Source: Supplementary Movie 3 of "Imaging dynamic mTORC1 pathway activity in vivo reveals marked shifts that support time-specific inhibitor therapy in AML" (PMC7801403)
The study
The authors transplant mouse MLL-AF9 AML cells carrying fluorescent reporters into sublethally irradiated mice and image them in the skull (calvarial) bone marrow of the living animal, to follow mTORC1 activity and cell death during disease and chemotherapy.

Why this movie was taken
It is the lower-magnification view of a pair of intravital confocal time lapses taken on day 2 of chemotherapy (doxorubicin plus cytarabine). The AML cells (FM4-SCAT3.2) express a caspase-3-sensitive FRET probe joining AmCyan and mVenus. The intact probe gives FRET; cleavage by caspase-3 removes it. Display colours: green, FRET-positive (live) cells; yellow, FRET-negative (apoptotic) cells. Single panel. The printed clock (10/17/2014) runs from about 17:42 to 20:21, about 159 min over 163 frames, or roughly 1 min per frame. No scale is given, and dark or dim red regions are not identified.

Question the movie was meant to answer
Does the FRET signal of AML cells in the marrow change during chemotherapy, and if so when and where in the field?

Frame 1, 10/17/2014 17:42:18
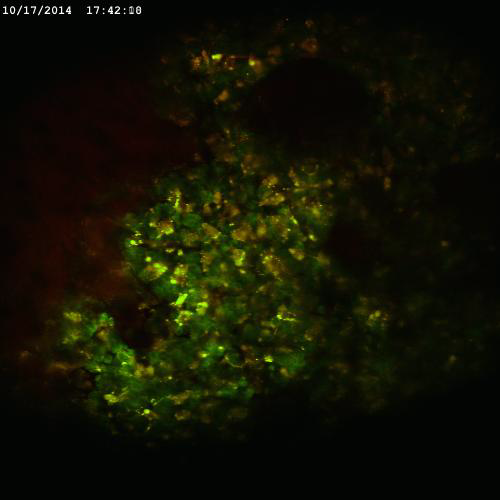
Leukemic cells fill this pocket of skull marrow on day 2 of chemotherapy, and FRET-negative bodies already lie among them as the recording opens, so some blasts may have died before it began. MLL-AF9 blasts normally crowd out blood formation here by dividing among the sinusoids, stroma and bone. Doxorubicin traps topoisomerase II on broken DNA and cytarabine stalls replication. In other work, such damage permeabilises mitochondria and activates caspase-9, then caspase-3. Caspase-3 cuts the linker of SCAT3.2, separating AmCyan from mVenus. A cut probe cannot be rejoined, so each cell's loss of FRET should be one-way, and the movie can test when and where that happens.

FRET-positive cells still form a nearly continuous sheet through the central and lower marrow, so many blasts have intact probe. FRET-negative cells and clumps are scattered among them, and prevail in the sparser upper marrow, so any death is unsynchronised and perhaps more advanced there. Some of these clumps are large, irregular and granular; they may be dying clusters or macrophages holding debris, and spontaneous death or autofluorescence could contribute. The rounded signal-free areas lack detectable AML cells and could be bone, vessels or unlabelled marrow. Dimness toward the edges may partly reflect imaging depth, so it cannot be read as cell loss.

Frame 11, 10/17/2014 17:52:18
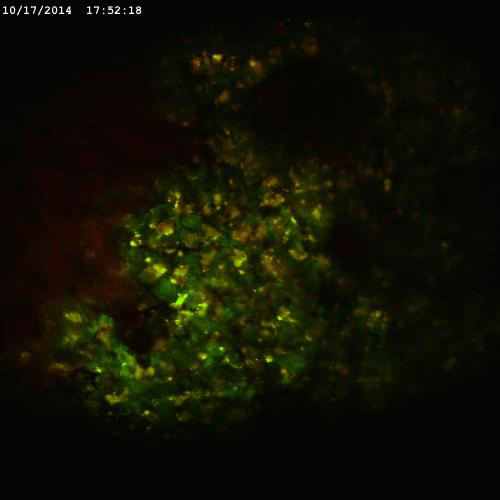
The leukemic sheet holds steady over these ten minutes: FRET-positive blasts keep their territory, and no cell can be followed convincingly from intact to cleaved probe. In other cell types, caspase-3 cleaves most of its substrate within minutes to tens of minutes once switched on, but cells reach that switch hours apart. A short quiet stretch therefore fits unsynchronised death, with few blasts crossing the threshold at once, and does not show that the survivors are resistant.

The large granular FRET-negative clumps keep their places and outlines, including those bordering the signal-free pocket, so they are neither dispersing nor being visibly cleared. That would suit sessile macrophages loaded with debris, or packed dead cells, equally well. In the last minute both FRET classes dim together across the marrow, most strongly toward its upper and lower ends, while the balance between them hardly moves. That is probably a small focal shift rather than probe cleavage.

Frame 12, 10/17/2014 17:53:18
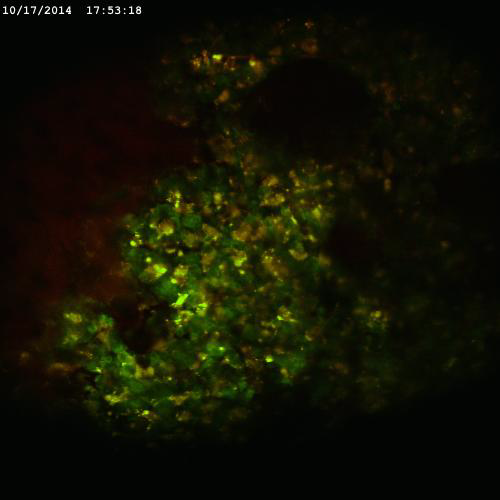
The leukemic marrow did not visibly change in this minute: the same FRET-positive blasts and FRET-negative granular clumps lie in the same places beside the signal-free pocket, and no blast can be seen losing its FRET. One minute is short even for the rapid phase of caspase-3 cleavage, so this adds little about the rate of death.

Both FRET classes look slightly brighter and crisper together, and the upper marrow regains the fine detail it had lost. Caspase-3 would instead shift the signal of individual cells, and a cut probe could not recover, so the shared return supports the earlier guess of a small focal shift, perhaps from the animal's breathing or slow tissue drift. Gains or losses of signal across the whole field should therefore not be read as blasts dying or recovering; a convincing death needs one cell to change while its neighbours stay constant.

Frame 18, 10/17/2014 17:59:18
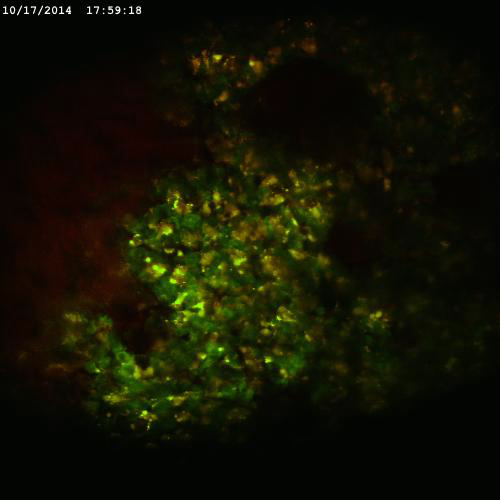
A small group of bright, irregular cells beside the signal-free pocket changes shape while the surrounding leukemic sheet stays put. Over about five minutes one compact body brightens and draws out into an elongated form while its immediate neighbours barely change. By the end, the group looks branched and partly joined. That local, gradual course suggests active cell deformation, perhaps by a phagocyte extending processes or a motile AML cell squeezing between neighbours. Fluorescent debris or autofluorescence could make a host cell visible here, but without a macrophage marker its identity is a guess. The signal is mixed between the two FRET classes and shows no clear loss of FRET, so this is not evidence of caspase-3 activation.

The final step is less trustworthy: dark gaps sharpen between blasts and the outlying lower lobe dims at once, which probably reflects a focal shift rather than cell loss. Elsewhere, most granular FRET-negative clumps hold their places, and no blast convincingly switches to cleaved probe.

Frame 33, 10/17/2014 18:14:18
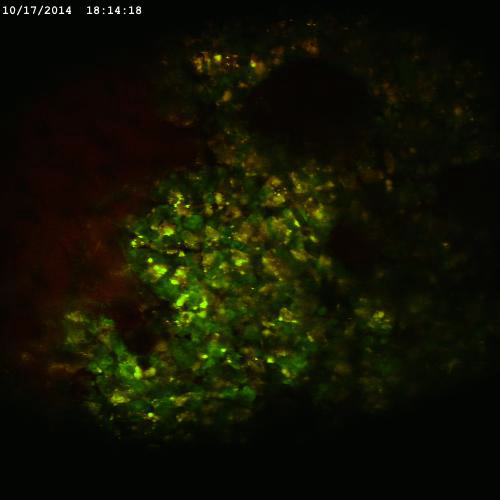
The bright cells beside the signal-free pocket keep remodelling in place, without dispersing or migrating away. Over fifteen minutes the separate elongated and forked bodies are bridged in stages, then become shorter and more lobed, ending as an arch of rounded pieces. This persistence across many frames strengthens the case for real deformation. My motile-blast idea now looks weaker, since the group makes little net progress; a resident phagocyte reshaping around fluorescent material fits better, though touching blasts or corpses changing shape could look similar. Rounding can accompany apoptosis, when caspase-activated ROCK1 drives actomyosin contraction, but the group stays bright and mixed in FRET class, so the probe does not support that here.

The surrounding FRET-positive sheet and most granular FRET-negative clumps keep their positions. No blast convincingly switches to cleaved probe, so over this half hour any new caspase-3 activation is too sparse or too subtle to detect at this magnification.

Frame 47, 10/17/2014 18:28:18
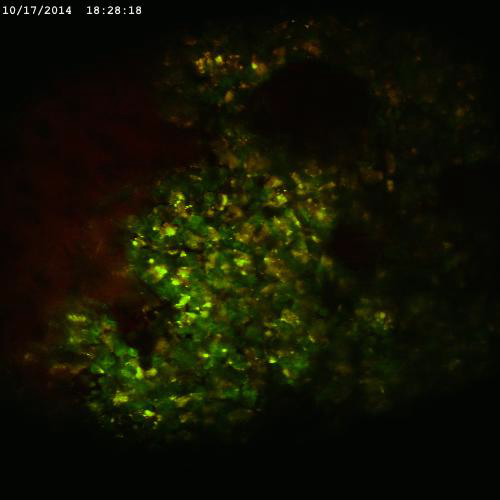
A FRET-positive blast near the margin of the sheet, lodged between two granular clumps, may be losing its probe. From about 18:19 to 18:27 its FRET-positive signal falls by about a quarter while its FRET-negative signal rises by about half, so the balance between them doubles as a nearby intact blast barely changes. A reciprocal change over minutes is what caspase-3 cleavage predicts. However, the neighbouring FRET-negative clump stretches toward this blast at the same time, so overlap could mimic it, and I would call it a possible death.

The bright group beside the signal-free pocket now comes apart rather than knitting together. Its right-hand limb thins and breaks into smaller bodies, while the body nearest the pocket stays bright and elongated, so the arch is lost without the group moving away. Most of the reshaping comes early, and the separated pieces then change little. A phagocyte withdrawing processes or redistributing engulfed fluorescent material could do this, but so could touching blasts pulling apart or a corpse fragmenting. Apoptotic fragmentation would call for FRET loss, and these pieces remain mixed in FRET class.

The rest of the FRET-positive sheet and most granular FRET-negative clumps hold their places.

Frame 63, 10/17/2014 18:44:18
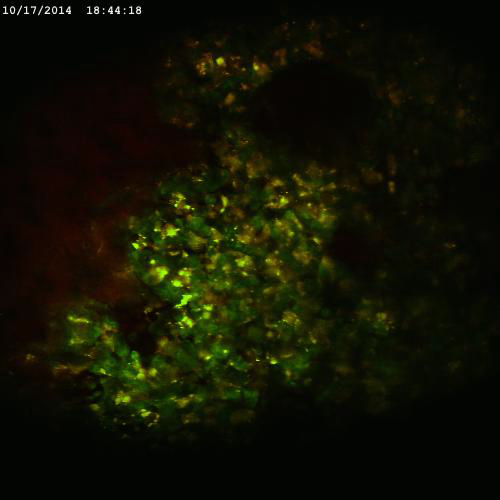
The bright group beside the signal-free pocket keeps reorganising in place, and its breakup is partly reversed. Over these sixteen minutes the body nearest the pocket stays bright and becomes more jagged, while the small pieces below it gather into a compact lobed clump; the right-hand remnant stays separate and dims. Regathering argues against my fragmenting-corpse option, since apoptotic pieces should not reassemble by themselves. A phagocyte redistributing its contents, or touching cells rearranging, fits better, though neither can be identified without a macrophage marker.

The blast between the granular clumps, which may have lost its FRET by 18:27, does not regain it. Both of its signals now fade and leave a dark gap. A corpse could be shrinking, leaking probe or being removed, but sinking out of focus would look the same, so this remains a possible death.

At the lower margin of the leukemia, a compact bright body becomes a cluster of smaller granules near the end. That could be a cell fragmenting or cargo spreading inside a host cell, but it shows no clear FRET loss, and a slight focal shift could contribute. Elsewhere the FRET-positive sheet and most FRET-negative clumps persist.

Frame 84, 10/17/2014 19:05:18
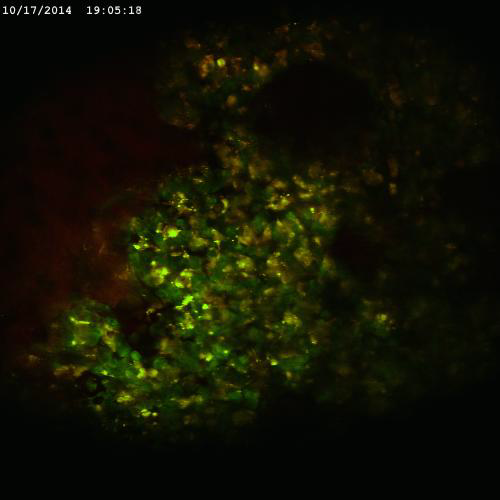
A single blast in the upper part of the sheet now appears to cross the apoptotic threshold. This round FRET-positive cell, touching a granular clump, had been stable for an hour. From about 18:44 to 18:55 its FRET-positive signal falls as its FRET-negative signal rises, nearly doubling the balance between them, while an adjacent intact blast does not change. The shift appears within the cell's own round outline, strongest on the side facing the clump, and then stays. That fits caspase-3 cutting the probe over about ten minutes; in the same study's culture movie, a cytarabine-treated AML cell also switches between one image and the next, then blebs. No blebs are resolved here, and FRET-negative material sliding over the cell could contribute, so I call it a probable death. The sheet as a whole keeps its FRET, so this is one cell's decision, not a wave.

Beside the signal-free pocket, the faint right-hand remnant of the bright group condenses within about four minutes into a small, bright, round body, while the lower clump loosens into granules. The round body keeps its mixed signal; the lower clump looks slightly more FRET-negative but has also dimmed, so I would not call either caspase-3 cleavage. At the lower margin, the granules I suggested might be a fragmenting cell end up as a compact pair again, which weakens that reading.

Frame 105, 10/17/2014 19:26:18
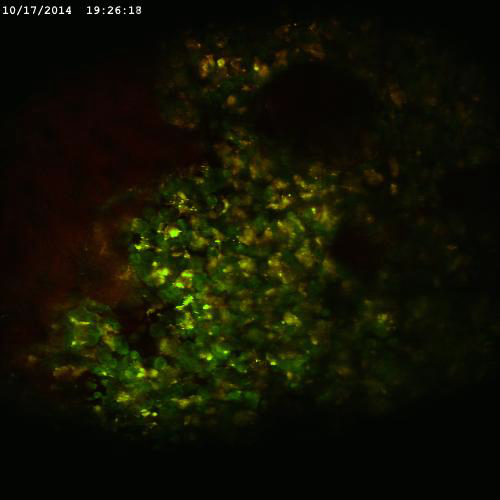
The blast that lost its FRET around 18:50 stays FRET-negative through these 21 minutes and looks smaller, with its neighbours unchanged. A lasting, one-way change suits a cleaved probe in a shrinking apoptotic cell better than a passing overlap, though drift partly out of focus could also shrink it. No second blast joins it convincingly, so death remains sparse and unsynchronised, and no phagocyte can be seen removing this corpse.

The bright group beside the signal-free pocket has quietened: its jagged body, the small round body and the granular lower clump keep their places, with only minor reshaping. The small round body has lasted well over half an hour without losing its mixed signal. A blast executing apoptosis would be expected to cleave most of its probe in that time, so my suggestion that its rounding marked a dying cell looks weaker. Stored material in a phagocyte, or a compact living cell, fits better, but neither is identified.

Along the pocket's lower edge, individual FRET-positive blasts stand out more clearly as smooth, round cells. They emerge gradually while the opposite side of the field loses detail, so a slow tilt of the focal plane explains this better than movement into the pocket. Their rounded shape is normal for leukemic blasts and, with FRET intact, is no sign of death. The FRET-negative clumps in the upper marrow persist.

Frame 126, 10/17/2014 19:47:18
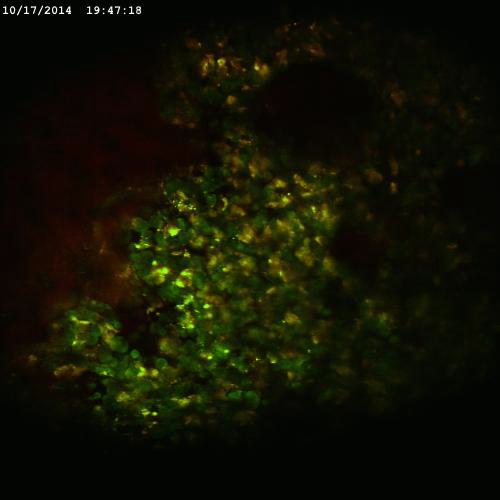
The bright group beside the signal-free pocket thins in place and does little else: over these 21 minutes its jagged body narrows and dims until an upper bar and a smaller fragment near the pocket stand almost apart. The small round body and the granular lower clump keep their positions, and the clump's mixed FRET signal hardly changes, so its earlier slight shift has neither deepened into a clear loss nor reversed. A phagocyte's slowly dwindling cargo could look like this, but so could closely packed cells slipping out of focus.

The blast that lost its FRET around 18:50 remains far more FRET-negative than it began, but its FRET-positive signal creeps up a little. Cut probe cannot rejoin, so intact blasts becoming visible around the shrunken cell probably add their signal. That partial return is also the main reason to keep overlap open as an alternative to death.

The smooth, round blasts at the pocket's lower edge keep their FRET, so they show no sign of caspase-3 activation despite two days of drug. The outlying right-hand marrow loses fine detail while its overall signal barely changes, which points to focus, not cell loss. No further blast convincingly switches to cleaved probe.

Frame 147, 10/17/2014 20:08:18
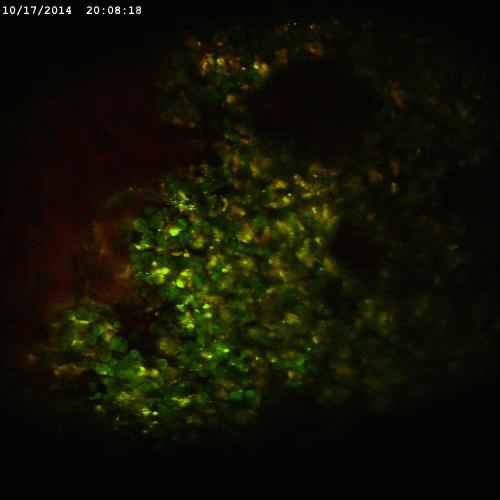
The leukemic marrow stays largely stable over these 21 minutes, and even the bright group beside the signal-free pocket is now nearly still. Its upper bar and the fragment near the pocket thin and dim slightly without joining or travelling, and the small round body and lower clump stay beside them. The earlier remodelling has therefore largely stopped. A phagocyte at rest with stored material would behave this way, but so would inert debris, and the mixed FRET signal cannot identify either.

Round, FRET-positive blasts at the pocket's lower edge and along the nearby left margin of the sheet keep smooth outlines without blebbing. Some look more distinct by the end, probably through focus or slight tissue drift rather than swelling or division. Their intact probe argues against caspase-3 execution now, but DNA damage or stress upstream of caspase-3 would be invisible to it.

The blast that lost its FRET around 18:50 still sits well to the FRET-negative side of its starting state, more than an hour later. The FRET-negative clumps in the upper marrow are not visibly cleared either, so dead or dying material leaves this field slowly, if at all, over such a period. No new blast convincingly switches to cleaved probe.

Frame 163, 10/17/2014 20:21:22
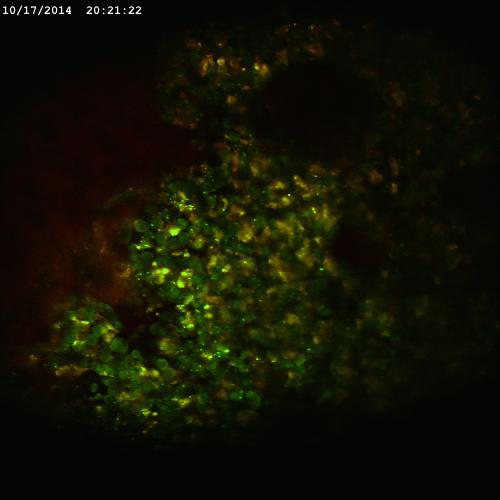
The leukemia as a whole ends the recording much as it began, with FRET-positive blasts still holding the central and lower marrow, but it has probably lost at least one cell to caspase-3. The blast that switched between 18:44 and 18:55 is still more FRET-negative than at the start, and a second blast about two cell diameters away may have switched from 18:19 and then faded. Two candidates in 159 minutes, in a sheet that keeps its overall FRET, fit sparse, unsynchronised death. Most of the FRET-negative material was already there at the start, so any cleavage behind it came earlier. The surviving blasts need not be resistant, since drug damage can act for hours before caspase-3 is switched on.

The FRET-negative clumps in the upper marrow also persist. In other tissues phagocytes often clear corpses within hours, so long-stored debris or autofluorescent macrophages now seem at least as likely as freshly dying blasts.

Beside the signal-free pocket, the bright group holds its upper bar, fragments and lower clump in place, without lasting FRET loss. Fine granules become crisper across many cells from about 20:18, all at once, so they probably reflect focus or image quality, not fragmentation.

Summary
MLL-AF9 blasts fill this calvarial marrow and carry a probe that loses FRET when caspase-3 cuts it, a step no cell can undo. Doxorubicin and cytarabine damage DNA, which in other work can activate caspase-3 after a delay that varies between cells. At 17:42 FRET-positive blasts already formed a sheet through the central and lower marrow, with FRET-negative granular clumps among them and prevailing above. That arrangement lasted to 20:21.

Within it, single cells changed. From about 18:44 to 18:55 a round blast touching a granular clump in the upper part of the sheet lost FRET while adjacent intact cells kept theirs. About two cell diameters away, another blast may have done so from 18:19 to 18:27 before fading. Beside the signal-free pocket, a bright group drew out and branched by 17:59, came apart by 18:28, partly regathered by 18:44, then quietened and thinned in place. Smooth, round FRET-positive blasts became gradually distinct at the pocket's edge, some by 19:05, and later along the left margin. I attribute this mainly to a slow tilt of focus.

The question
Yes, but only in individual cells. The clearest FRET loss is in one blast in the upper part of the sheet: over about ten minutes (18:44 to 18:55) its FRET-negative signal rose as its FRET-positive signal fell, nearly doubling their ratio. The change persisted, though part of it drifted back later, probably as intact neighbours overlapped the shrunken cell. A nearby blast (18:19 to 18:27) is a weaker candidate because a FRET-negative clump stretched toward it. No region changed: the sheet and the upper marrow kept their own FRET balance throughout, so the FRET-negative material above predates the recording. Death during these 159 minutes was therefore sparse and unsynchronised. Other deaths could be missed at this magnification, and without pretreatment frames or an untreated mouse the movie cannot show that chemotherapy caused them.

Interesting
The two blasts that may have switched lie close together beside granular FRET-negative clumps (18:19 to 18:55). Death could be locally favoured, by drug access or by neighbouring phagocytes, or two cells could coincide by chance. I am fairly confident of the first FRET change and unsure of the second. Mapping switches against vessels and macrophages in treated and untreated mice would test this.

The bright group beside the pocket extended, separated and regathered in place (17:59 to 18:44), then settled. It could be a phagocyte moving engulfed material; marrow macrophages do take up dead AML cells (PMC8884913). I am moderately sure the deformation is real, but unsure of the identity. Imaging with a macrophage reporter, with and without macrophage depletion, would test it.

FRET-negative clumps in the upper marrow outlast the recording (17:42, 20:21). They could be uncleared corpses, debris stored in macrophages, or autofluorescence. Persistence is clear; cause is uncertain. Spectral imaging of leukemia-free treated marrow, then cleaved-caspase-3 and macrophage staining, would separate these.

